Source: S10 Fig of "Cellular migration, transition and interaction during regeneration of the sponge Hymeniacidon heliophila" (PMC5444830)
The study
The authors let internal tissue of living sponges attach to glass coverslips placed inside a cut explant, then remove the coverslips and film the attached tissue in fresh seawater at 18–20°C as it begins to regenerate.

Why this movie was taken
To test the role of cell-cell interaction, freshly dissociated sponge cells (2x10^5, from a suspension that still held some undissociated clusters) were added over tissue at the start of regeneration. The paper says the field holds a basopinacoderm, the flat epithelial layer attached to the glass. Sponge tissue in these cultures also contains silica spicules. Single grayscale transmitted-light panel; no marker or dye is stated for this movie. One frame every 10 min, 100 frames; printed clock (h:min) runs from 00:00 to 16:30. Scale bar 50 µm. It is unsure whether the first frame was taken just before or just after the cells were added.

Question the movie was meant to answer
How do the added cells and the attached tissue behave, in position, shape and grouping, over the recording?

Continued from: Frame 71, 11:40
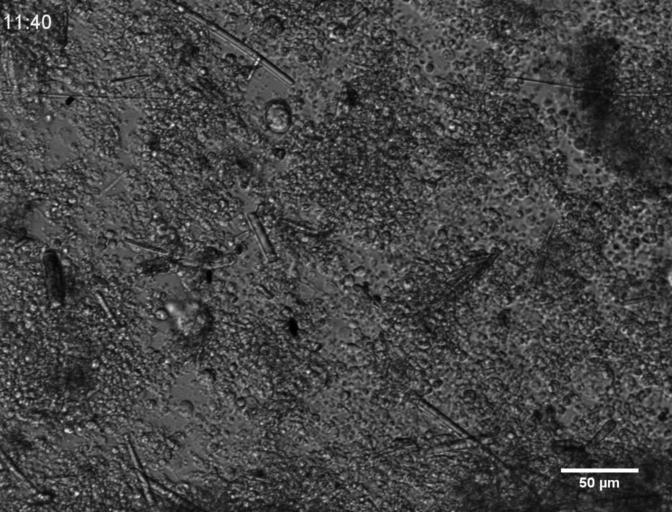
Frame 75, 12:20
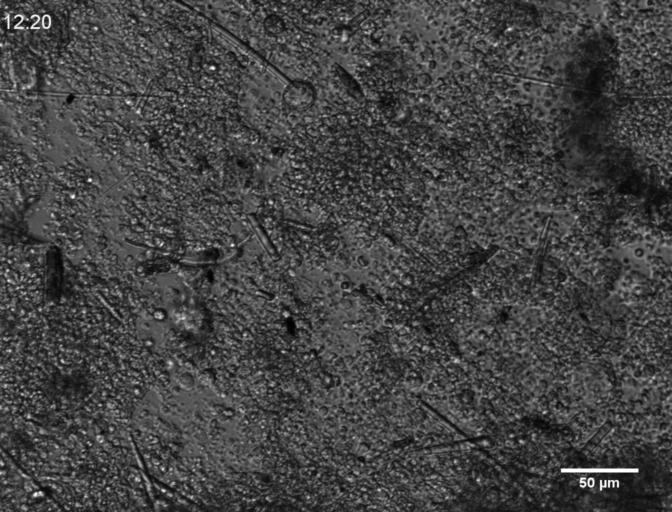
A second opaque visitor rearranges loose material but leaves most of the cell layer in place. The roughly 120 µm body, present only at 12:10, resembles the one at 08:40 and is probably the same kind of small animal or large ciliate. By 12:20 its site still holds dense rounded cells and the anchored upper spicule.

The 20 µm sphere barely moves until 12:00, seems to be pushed aside under the visitor's edge at 12:10, then rests against the spicule tip at 12:20, looking flatter. Such jumps weaken the earlier idea of neighbouring cells pulling it; it is only loosely held. A spindle-shaped body nearby, new at 12:20, is probably a diatom shell or protist left or exposed there.

Slower remodelling continues away from the visitor. The cell-free patch below the left-hand clump widens over several intervals, consistent with crawling toward adhesive neighbours. The clump itself becomes dull and diffuse, probably loosening or flattening, though a focus change could contribute.

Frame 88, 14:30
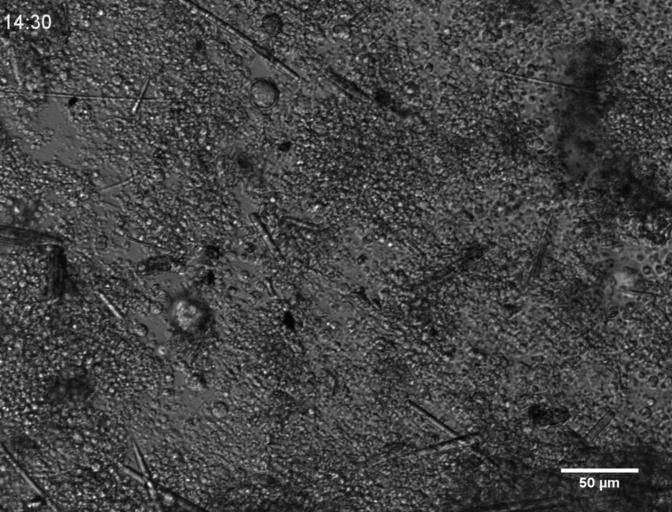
The added cells are settling down: neighbouring frames become more alike across the field after about 12:30, so cells are changing places less than in the preceding hours. They are also slowly evening out their layer at left, so local redistribution still outweighs fusion. Cells gradually narrow and dot the cell-free patch below the left-hand clump, mostly after 13:50, and much of the pale strip nearer the left edge fills too. Higher up, by contrast, they keep a patch roughly 30 µm wide open with a sharper border. Such slow, opposite changes fit crawling combined with cell-cell adhesion, though resettling may help. Firmer attachment or tighter crowding could slow the exchange, as could waning activity; the movie cannot separate these.

The clump is bright and compact again by 12:40, elongates around 13:50–14:10, then rounds up, so its loosening at 12:20 was not sustained. Intermittent contraction is possible, but so is rolling.

The 20 µm sphere edges away from the spicule tip, looks oval at 14:10, then lies about 20 µm away at 14:30 with a small patch exposed above it. It seems soft and loosely held, perhaps a protist or a cyst. The dark upper-right mass stays near its site, thinning slightly.

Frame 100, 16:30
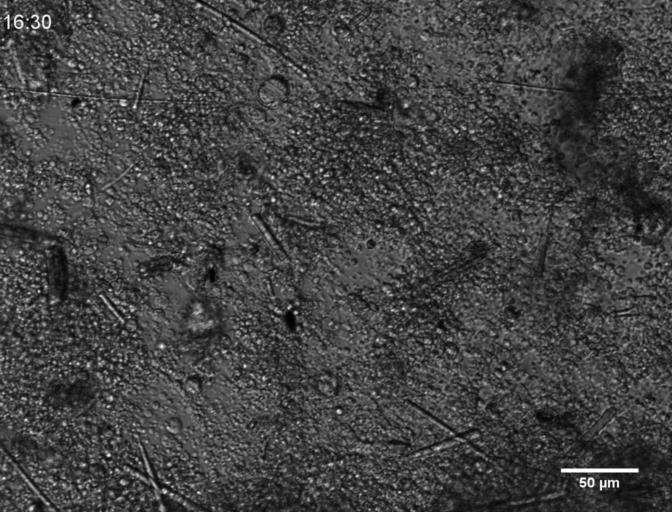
The added cells end the recording as a crowded, nearly continuous layer, still uneven in density. They have joined into broad groups without fusing into one compact aggregate, and many are still round. The largest cluster, about a quarter darker than its surroundings early on, no longer stands out, so its cells have probably spread into the sheet. Frame-to-frame exchange is at its lowest since settling. Cells dot and blur the left-hand patch that was still clear at 14:30, mainly after 15:30, so that opening was also temporary. A pale area right of centre becomes slightly clearer.

The 20 µm sphere and the upper spicule beside it edge about 5–7 µm in the same direction, while the lower crossed spicules barely move. Nearby cells may be tugging that region, although passive drift is possible. The bright left-hand clump becomes roughly triangular from 15:30, then dims without clear spreading.

A dark rod about 30–35 µm long lies beside the central-right bundle at 15:30, about 95 µm away toward the centre at 15:40, and is gone by 15:50; it is probably a motile visitor, and it leaves the layer in place. Without a label, the movie cannot show whether added cells entered the basopinacoderm or only lie above it.

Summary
Sponge tissue rebuilds through mobile cells that crawl, adhere and sort. From 00:00 to 00:20, faint spots that probably mark the basopinacoderm mostly stayed in place, while spindle-shaped or branched cells changed outline and loose rounded cells changed position above it. Dissociated cells and clumps settled at 00:30–00:40 and hid this tissue. By 01:00–01:40, some neighbouring groups merged or condensed into sharply bordered masses, probably through adhesion and actin-based contraction, but the layer was already spreading. Clear gaps shrank from roughly a tenth of the field at 01:00 to about 2% by 04:00 and did not widen again overall. Afterwards cells mostly shifted locally, opening and refilling small gaps. The largest cluster thinned in stages (01:40–04:00, 06:20–07:00, then slowly) until it no longer stood out. Passing organisms displaced loose clumps and probably stripped a thick block at right (08:40–08:50), but most of the layer stayed. From about 12:30 the cells changed places less. By 16:30 they formed a crowded, nearly continuous layer with many round cells. No single compact aggregate or organised new structure, such as a canal or chamber, was visible.

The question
The movie answers this partly. The added cells first settled (00:30–00:40), some grouped into masses (01:00–01:40), and they then spread into a broad, connected layer (mostly by 04:00) that kept rearranging locally and slowed after 12:30. Many single cells remained round. The layer as a whole went nowhere: no lasting common direction of movement appeared, whereas dense native tissue in another movie of the study is displaced collectively. Crawling is likely, but resettling, drift and visitors also moved cells, and ten-minute intervals prevent most cells from being followed. The attached tissue's behaviour is clear only before 00:30; afterwards it was covered. Smooth gaps may still have been lined by basopinacoderm rather than being bare glass. Without a label, the movie cannot show whether added cells joined that epithelium. There is also no matched field without added cells.

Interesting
1. The largest early aggregate flattened instead of continuing to round up, and the field did not gather into one centre. In regenerating tissue of this species, most cells later migrate collectively toward one or two clusters within 24 h (PMC13582140). Here, adhesion to underlying tissue or matrix may have overcome cohesion between cells. The loss of the pile is fairly certain; the cause is not, since slumping is possible. Plating labelled cells on living tissue, bare glass and non-adhesive surfaces, with or without actin inhibitors, would test this.

2. Some spicules slid, swung or splayed (00:10–00:40, after 06:20) while others barely moved. Cells may pull on loose skeleton; in a freshwater sponge, transport cells are known to carry spicules (PMC6322483). Confidence is low, because the earliest spicule changed direction between frames, and visitors and drift also move objects. Faster imaging of labelled cells touching spicules, with a myosin inhibitor, would help.

3. Visitors left most cells in place but moved raised material: a dark clump shifted about 45 µm as a filament passed (04:20–04:40), a thick block was lost (08:40–08:50), and the upper-right mass was pushed aside (10:50). Attachment may therefore differ between the layer and material above it. Confidence is moderate that the layer held, but low about its adhesion strength. Controlled flow at successive times, in filtered seawater without visitors, could measure it.

